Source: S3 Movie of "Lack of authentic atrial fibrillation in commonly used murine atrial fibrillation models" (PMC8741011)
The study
The authors profile several mouse models used to study atrial fibrillation, with ECGs, electrical recordings inside the atrium and optical mapping. One model lacks the kinase LKB1 in the heart only (Cardiac-LKB1 KO).

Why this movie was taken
It is the control for the Cardiac-LKB1 KO hearts. A whole control mouse heart (control littermates are LKB1 flox/flox without αMHC-Cre) is isolated, perfused at 37°C and loaded with Di-4-ANEPPS, a dye whose fluorescence reports membrane potential. Left: the heart in grey with a colour overlay of the fluorescence change (dF); no colour key is given. The view includes left atrium and left ventricle, but neither is labelled. Right: signal over time at two points joined by lines to the image (black, upper point; red, lower point), 13.20 ms per division; the full traces appear from the first frame. The file label, "EC uncupler", suggests an excitation-contraction uncoupler was used. The printed clock runs from 2326.40 to 2458.40 ms, about 2.4 ms per frame if evenly spaced. No scale bar.

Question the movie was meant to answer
Where and when does electrical excitation appear over the surface of a control heart?

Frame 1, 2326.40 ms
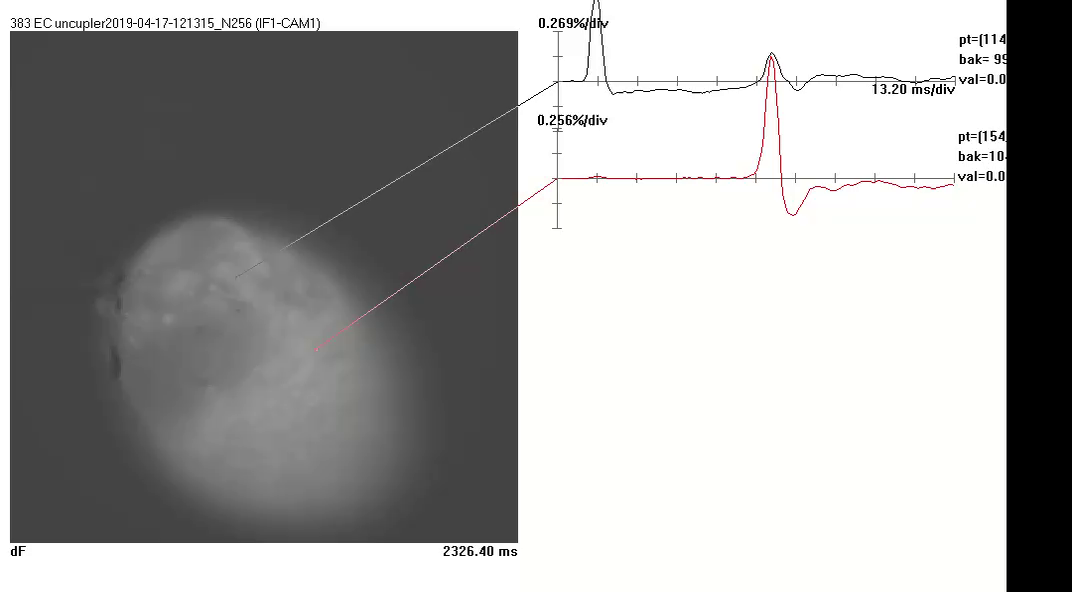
Between beats, this control heart is electrically quiet: no activation overlay lies on its surface, and both traces start at baseline. Its cardiomyocytes are presumably at their negative resting potential, with Di-4-ANEPPS in their membranes ready to report depolarization. The upper point probably lies on left atrium and the lower one on the larger left ventricular body, judging by position and timing.

Normally, the sinoatrial node fires first, and sodium current and gap junctions carry excitation through the atria. The AV node, the usual electrical route to the ventricles, conducts slowly, allowing filling before the His-Purkinje network rapidly excites the ventricles. The uncoupler, if present, suppresses contraction so that motion does not mimic voltage.

The traces already show what is coming: the upper point deflects about 13 ms into the sequence, the lower at about 71 ms. That 58 ms lag fits atrioventricular conduction, though the node itself is not seen. The upper point's smaller second deflection coincides with the lower peak, so it is probably ventricular light reaching that site rather than a second atrial beat. The spikes are brief, with undershoots, and may emphasize upstrokes, so their width is not a safe measure of action potential duration. The movie tests whether this ordered sequence holds with LKB1 intact.

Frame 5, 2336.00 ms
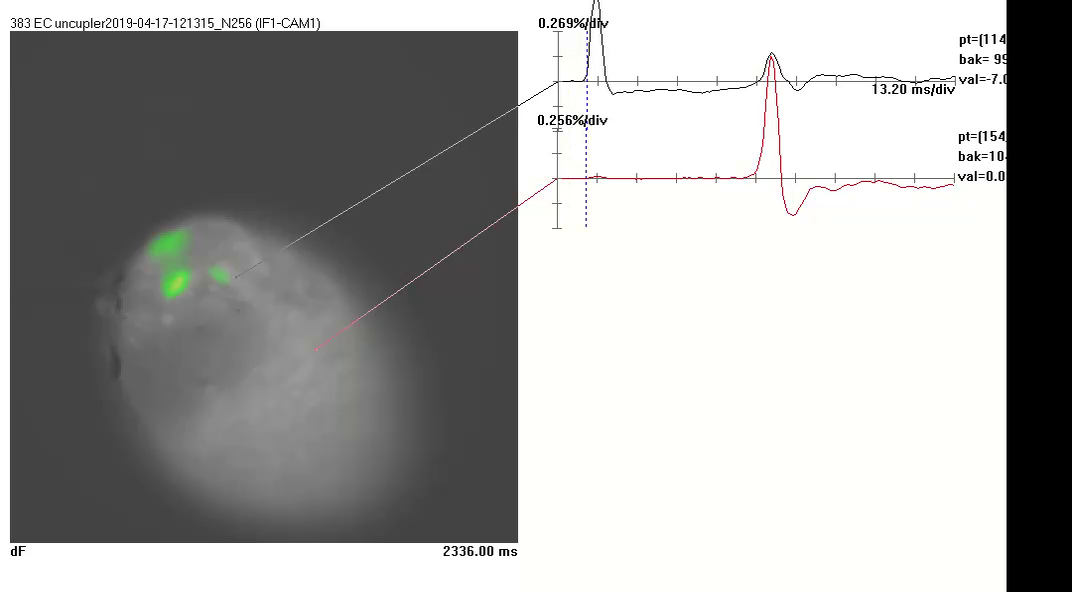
The atrium has begun to depolarize while the ventricle stays at rest. After about 7 ms of quiet, the outer atrial margin shows at most a faint hint of signal at 2333.60 ms; one frame later, three patches of presumed left atrial myocardium are active, one next to the upper point, whose trace is just leaving baseline. Sodium channels opening in coupled myocytes would recruit tissue this quickly.

The patches need not be separate pacemakers. One wave could cross the atrium within a frame or two, and uneven wall thickness, dye loading or the display threshold could break it up. It probably came from the sinus node through interatrial muscle, but that origin is not visible, and the faint edge signal is weak evidence for direction.

The ventricular trace remains flat, as expected if the impulse has yet to pass the AV node. The upper point's raw value goes negative as its trace rises, suggesting an inverted plot: Di-4-ANEPPS commonly dims on depolarization at long emission wavelengths.

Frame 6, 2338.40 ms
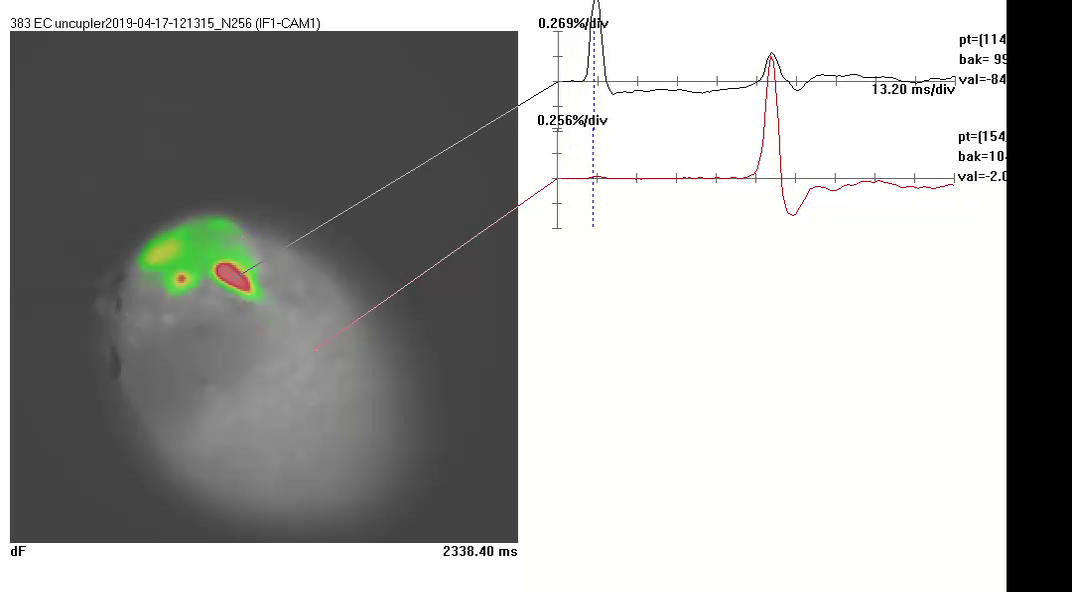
Within a single 2.4 ms step, atrial activation goes from patches to a broad sheet with about three times the area. The three patches have joined over the presumed left atrium, which supports a single rapid wave through well-coupled myocytes rather than separate pacemakers. The myocardium beside the upper point was the weakest patch and is now the strongest, with its trace near its peak and its raw value at -84, which fits the inverted plot. Tissue there probably depolarized slightly later than the outer and inner patches, but local thickness or dye loading could also set signal strength, so direction remains uncertain.

Excitation stays within the atrium, thinning out toward its ventricular side, and the ventricular body stays quiet. In other hearts, the fibrous annulus insulates the ventricles, leaving the AV node as the route through; neither is visible here. The lower point's tiny deflection (-2.0) coincides with atrial firing and is probably scattered atrial light or noise, not early ventricular activation.

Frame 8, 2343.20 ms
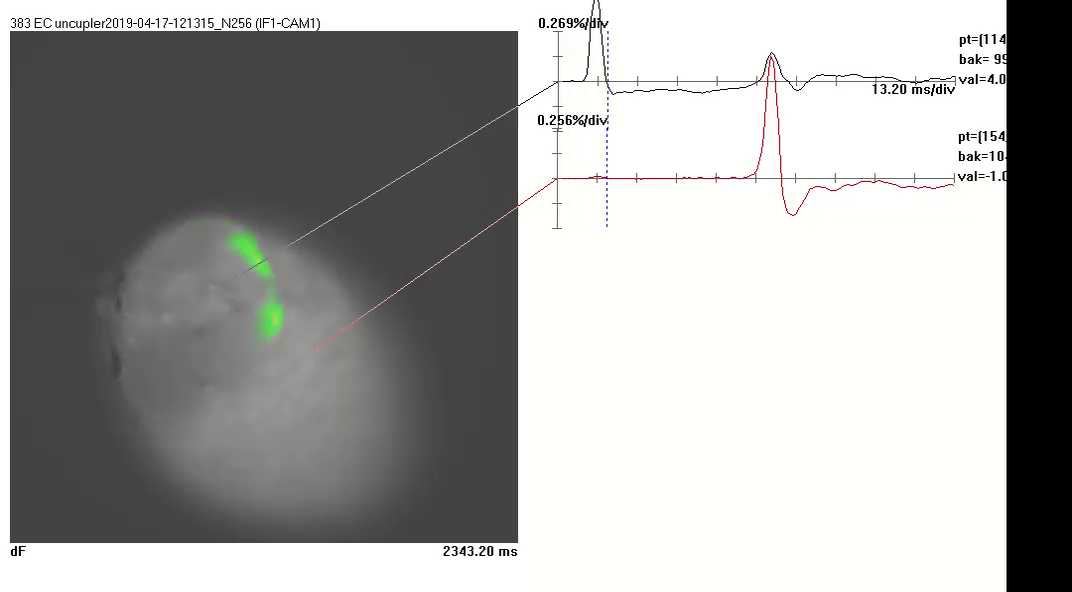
The atrial wave now reaches its far edge. Excitation cleared first from the outer atrium while a strong band built up beside the ventricle, then shrank to a thin strip at that border. This ordered shift supports one wave crossing the presumed left atrium in about 7 ms, and settles the direction left open earlier: outer side toward the ventricular side. The strip's lower end is continuous with the band, so it is probably the auricle's margin lying over the ventricle, rather than early ventricular tissue.

The upper point fell from -84 to +4 in 4.8 ms, probably too fast for full repolarization even in mouse atrium. More likely, the processed signal marks upstrokes, and myocytes behind the front remain depolarized and refractory, which would stop the wave turning back. The ventricular point stays flat, consistent with the impulse still being delayed in the unseen AV node.

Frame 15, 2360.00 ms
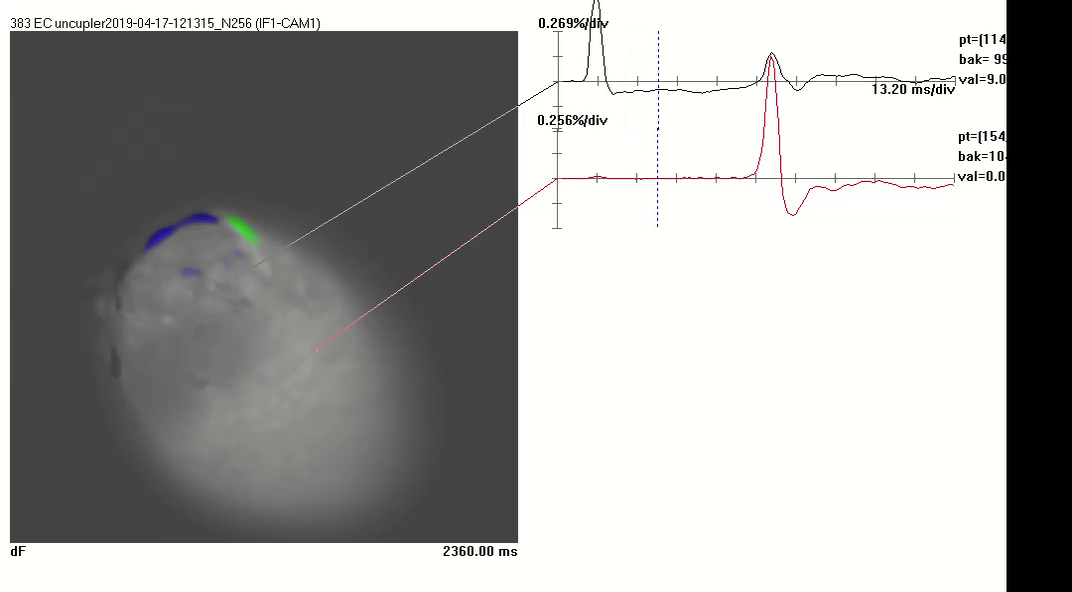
The atrium finishes depolarizing while the ventricle stays electrically at rest. After the border strip goes quiet, a small inner patch of presumed atrial myocardium, silent until then, lights up at 2345.60 ms, shrinks by 2348.00 ms and is gone at 2350.40 ms. It lies just beside tissue that fired about 5–7 ms earlier, so it is probably a late-activated pocket that a slowed or curving wave reached last, though deeper tissue could contribute. The border was therefore not the last tissue to fire.

From 2352.80 ms a different signal appears along the outer atrial rim: first one segment opposite-signed to activation, joined from 2355.20 ms by a clear activation-signed neighbour nearer the upper point. Both strengthen in place. A new wave should travel. Fixed, edge-hugging pairs more likely mean slight atrial contraction shifting the rim, beginning about 15 ms after excitation, with uncoupling incomplete. Repolarization could add to the opposite-signed part.

The upper point's value drifts only from +13 to +9, giving no sign of a second atrial upstroke. The ventricular point stays near zero 21 ms after the atrial peak, consistent with continuing AV delay.

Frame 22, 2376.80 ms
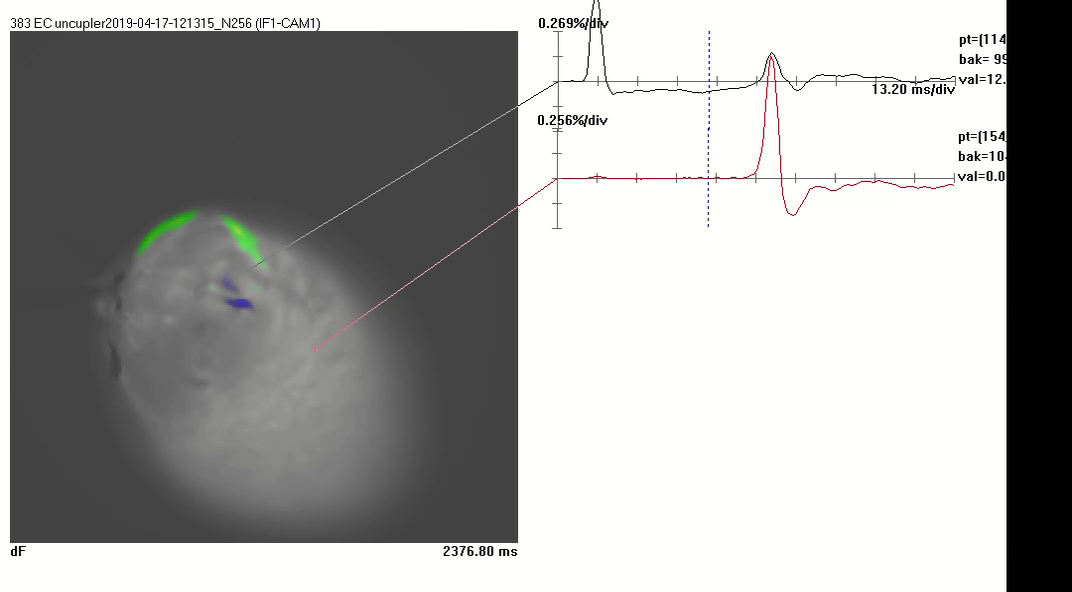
The atrium is probably in the weak mechanical phase of its beat while the impulse is still held up before the ventricle. The rim segment nearer the upper point strengthens until about 2369.60–2372.00 ms, some 31–34 ms after the atrial peak, then fades slowly. The neighbouring outer segment reverses sign: activation-signed change appears at the extreme edge at 2367.20 ms and replaces the opposite-signed signal by 2372.00–2374.40 ms. This is far slower than the roughly 7 ms electrical wave, and plausible for a residual mouse atrial twitch.

The opposite-signed pairing along the rim was therefore temporary, as both segments now share one sign. If the plot is inverted, that sign means dimming, as expected where a shortening wall withdraws from its edge; the opposite-signed spots inside could be brighter tissue shifting. Repolarization alone explains the reversal poorly, though a small contribution remains possible.

The upper point only drifts between +9 and +13, so a second atrial beat is unlikely. The ventricle stays within 2 units of zero, 38 ms after the atrial peak, consistent with continuing AV delay.

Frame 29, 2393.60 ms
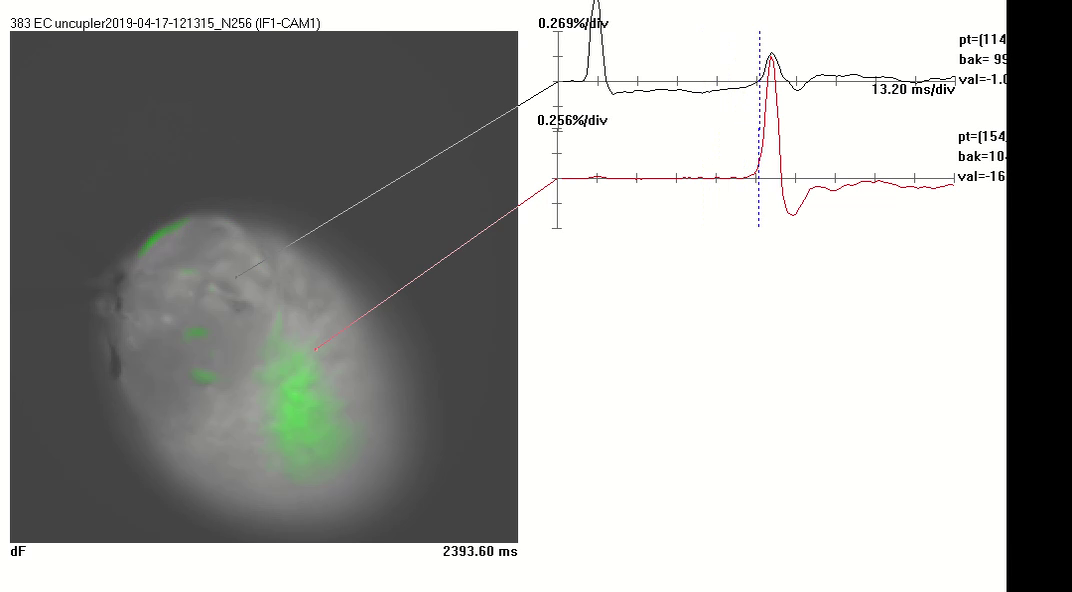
The impulse has reached the left ventricle: its myocytes are depolarizing about 58 ms after atrial activation appeared. At 2391.20 ms the ventricular surface shows no patch, though the lower point has edged to -5. One frame later a broad patch is active on the mid-ventricular wall, strongest apical to that point, which sits at its margin at -16, still on its early upstroke. Only a thin, faint tail points toward the atrium, so direct spread from the atrium is unlikely. It fits Purkinje fibres exciting the inner wall, with the wave then breaking through to the epicardium, although that route is not visible. In other mouse hearts the first left ventricular breakthrough is usually apical, but lies higher on the obtuse margin in about 30% (PMC7957598). The delay is on the long side of the PR interval of isolated mouse hearts, 47 ± 10 ms (PMC10663365).

The atrial rim signal nearer the upper point and the opposite-signed inner spots had faded by 2388.80–2391.20 ms, while the outer rim persists but thins. This is probably the residual atrial twitch relaxing, so atrial contraction largely precedes ventricular excitation.

The upper point shifts faster (+7, +4, -1) as the ventricle fires, supporting ventricular light pickup. Two small new spots lie in a dimmer zone between atrium and ventricle, at fixed dark surface marks, so they are probably motion or stray ventricular light.

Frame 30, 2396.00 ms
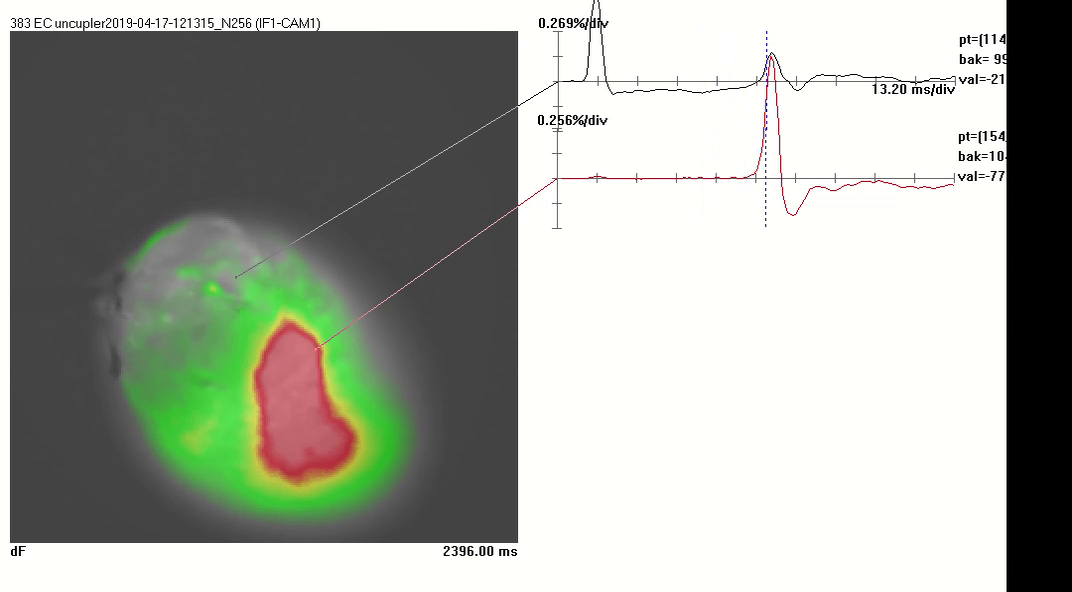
The ventricles go from local breakthrough to near-global depolarization in one 2.4 ms step. The first patch has become a strong core on the presumed left ventricular wall, enlarged toward both base and apex, with weaker signal over most of the remaining ventricular surface. Myocytes at the lower point, now on the core's edge, jump from -16 to -77, about 60% of the peak on their trace.

Muscle-to-muscle spread at typical mouse speeds (roughly 0.5–0.7 mm/ms in other work) would cover only 1–2 mm in this time. Activation this broad therefore more likely reflects Purkinje fibres exciting many sites almost together. A fainter separate maximum on the opposite side of the ventricular body could be a second breakthrough, perhaps right ventricular, though scattered light from the core may exaggerate the extent.

The upper point reaches only -21, against -84 during its own beat, and the signal fades toward the outer atrium. This graded, synchronous change strengthens the case for ventricular light pickup rather than atrial re-excitation.

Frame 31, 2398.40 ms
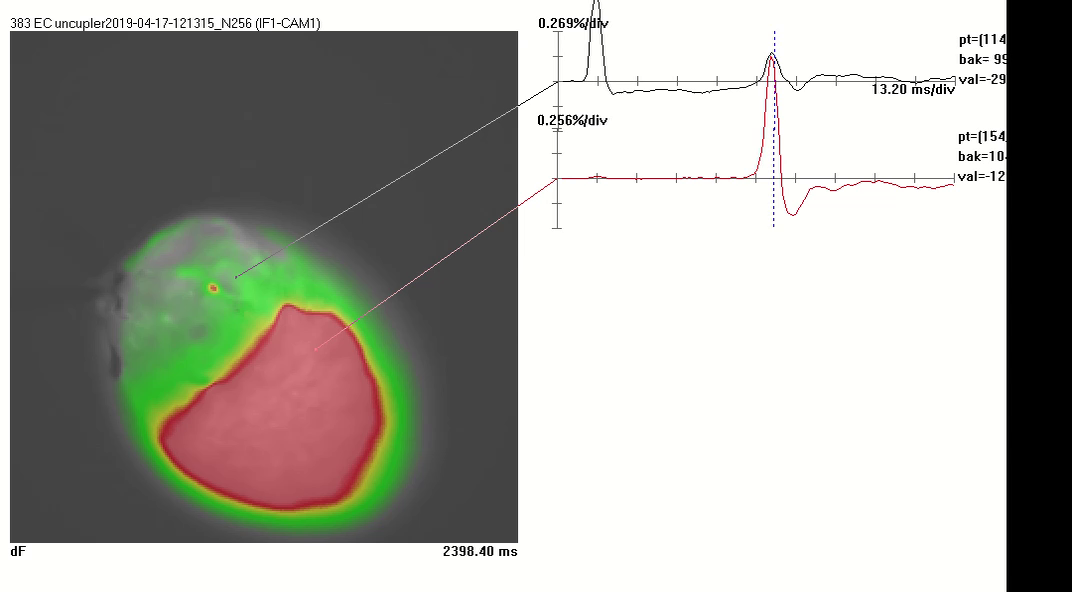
Most of the ventricular surface is now depolarizing together, within about 5 ms of the first patch on the wall. The strong core has expanded toward base and apex and across the ventricular body, absorbing the fainter separate maximum. That rise in place fits a second area of Purkinje-driven activation better than scattered light alone, though a wave from the core could also have merged with it. Such synchrony would normally let the ventricular walls contract as a unit.

Myocytes at the lower point are at about the peak of their signal: the trace shows a height near 120, the printed "-12" being cut off.

Strong activation ends at a dimmer zone between the bright ventricular wall and the atrium, where a weaker signal continues. That zone was silent during the atrial beat and responds only now, so it is probably dimly lit or out-of-focus ventricular base, or a vessel picking up ventricular light; the electrical border with the atrium would then lie on its far side. The upper point reaches only -29, peaking with the ventricle, so ventricular light pickup remains likelier than a second atrial beat. One tiny inner atrial spot strengthens in place without spreading, so it gives no evidence of a new atrial wave.

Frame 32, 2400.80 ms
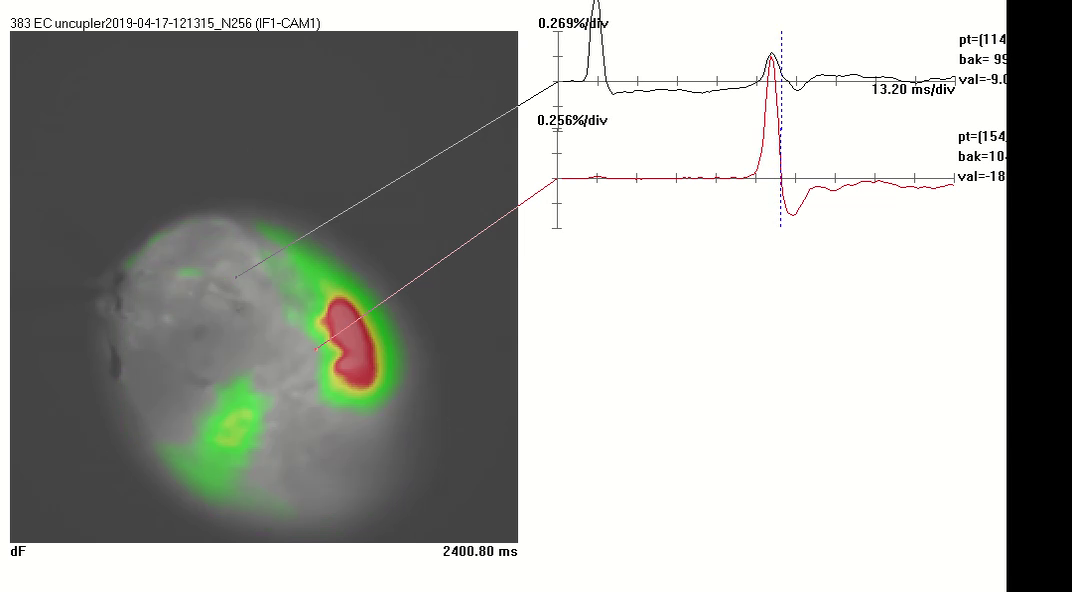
The ventricles are finishing their activation, with the latest strong upstrokes probably along the left ventricular lateral margin. The mid-wall and presumed apex, which held the early core, have gone quiet, leaving one strong lateral patch that trails toward the base and a weaker one on the opposite flank, reaching up to the dimmer basal zone. This fits Purkinje-driven excitation spreading outward from the mid-wall to the flanks and base. Activation now spans about 7 ms from the first patch.

Myocytes at the lower point drop from about -120 to -18 in 2.4 ms, probably too fast for repolarization. As in the atrium, the signal most likely marks upstrokes, leaving the quiet myocardium still depolarized and refractory. The strong patch could also partly reflect thicker wall or better dye loading.

The upper point falls from -29 to -9 alongside the ventricle, and the tiny inner atrial spot nearly vanishes, further weakening the case for a second atrial beat.

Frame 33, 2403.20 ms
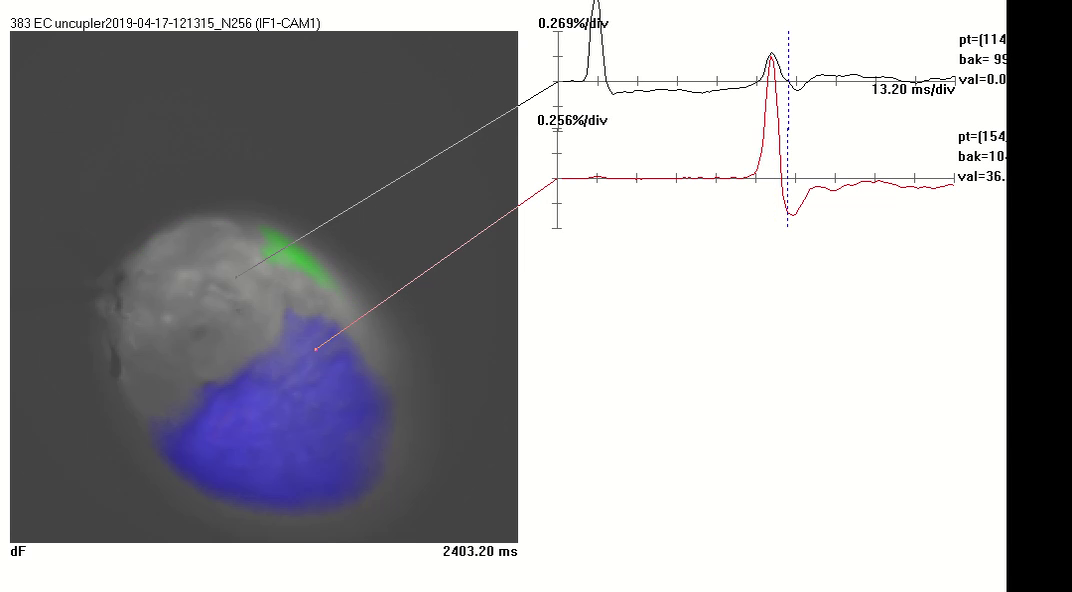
The ventricles have almost finished depolarizing: the strong lateral patch is gone, and only its basal end remains active, as a weak strip beside the atrium. The strip is a leftover of the signal already present there 2.4 ms earlier, which supports spread from mid-wall to flank to base. If it is all late left ventricular base, ventricular activation lasts about 10 ms, but rim motion or stray light could contribute.

Most of the bright ventricular wall now gives an opposite-signed signal, and the lower point swings from -18 to +36. It includes about half of the lateral core that was strongly active 2.4 ms earlier, too abrupt for full repolarization. It is probably mostly an undershoot of the upstroke-weighted signal, with early repolarization by mouse potassium currents possibly contributing. Motion is less likely so soon, since the atrial rim signal took about 15 ms to appear.

The opposite-signed signal largely stops at the dimmer basal zone, short of the atrium, and the upper point is back at zero, so the atrium shows no new beat.

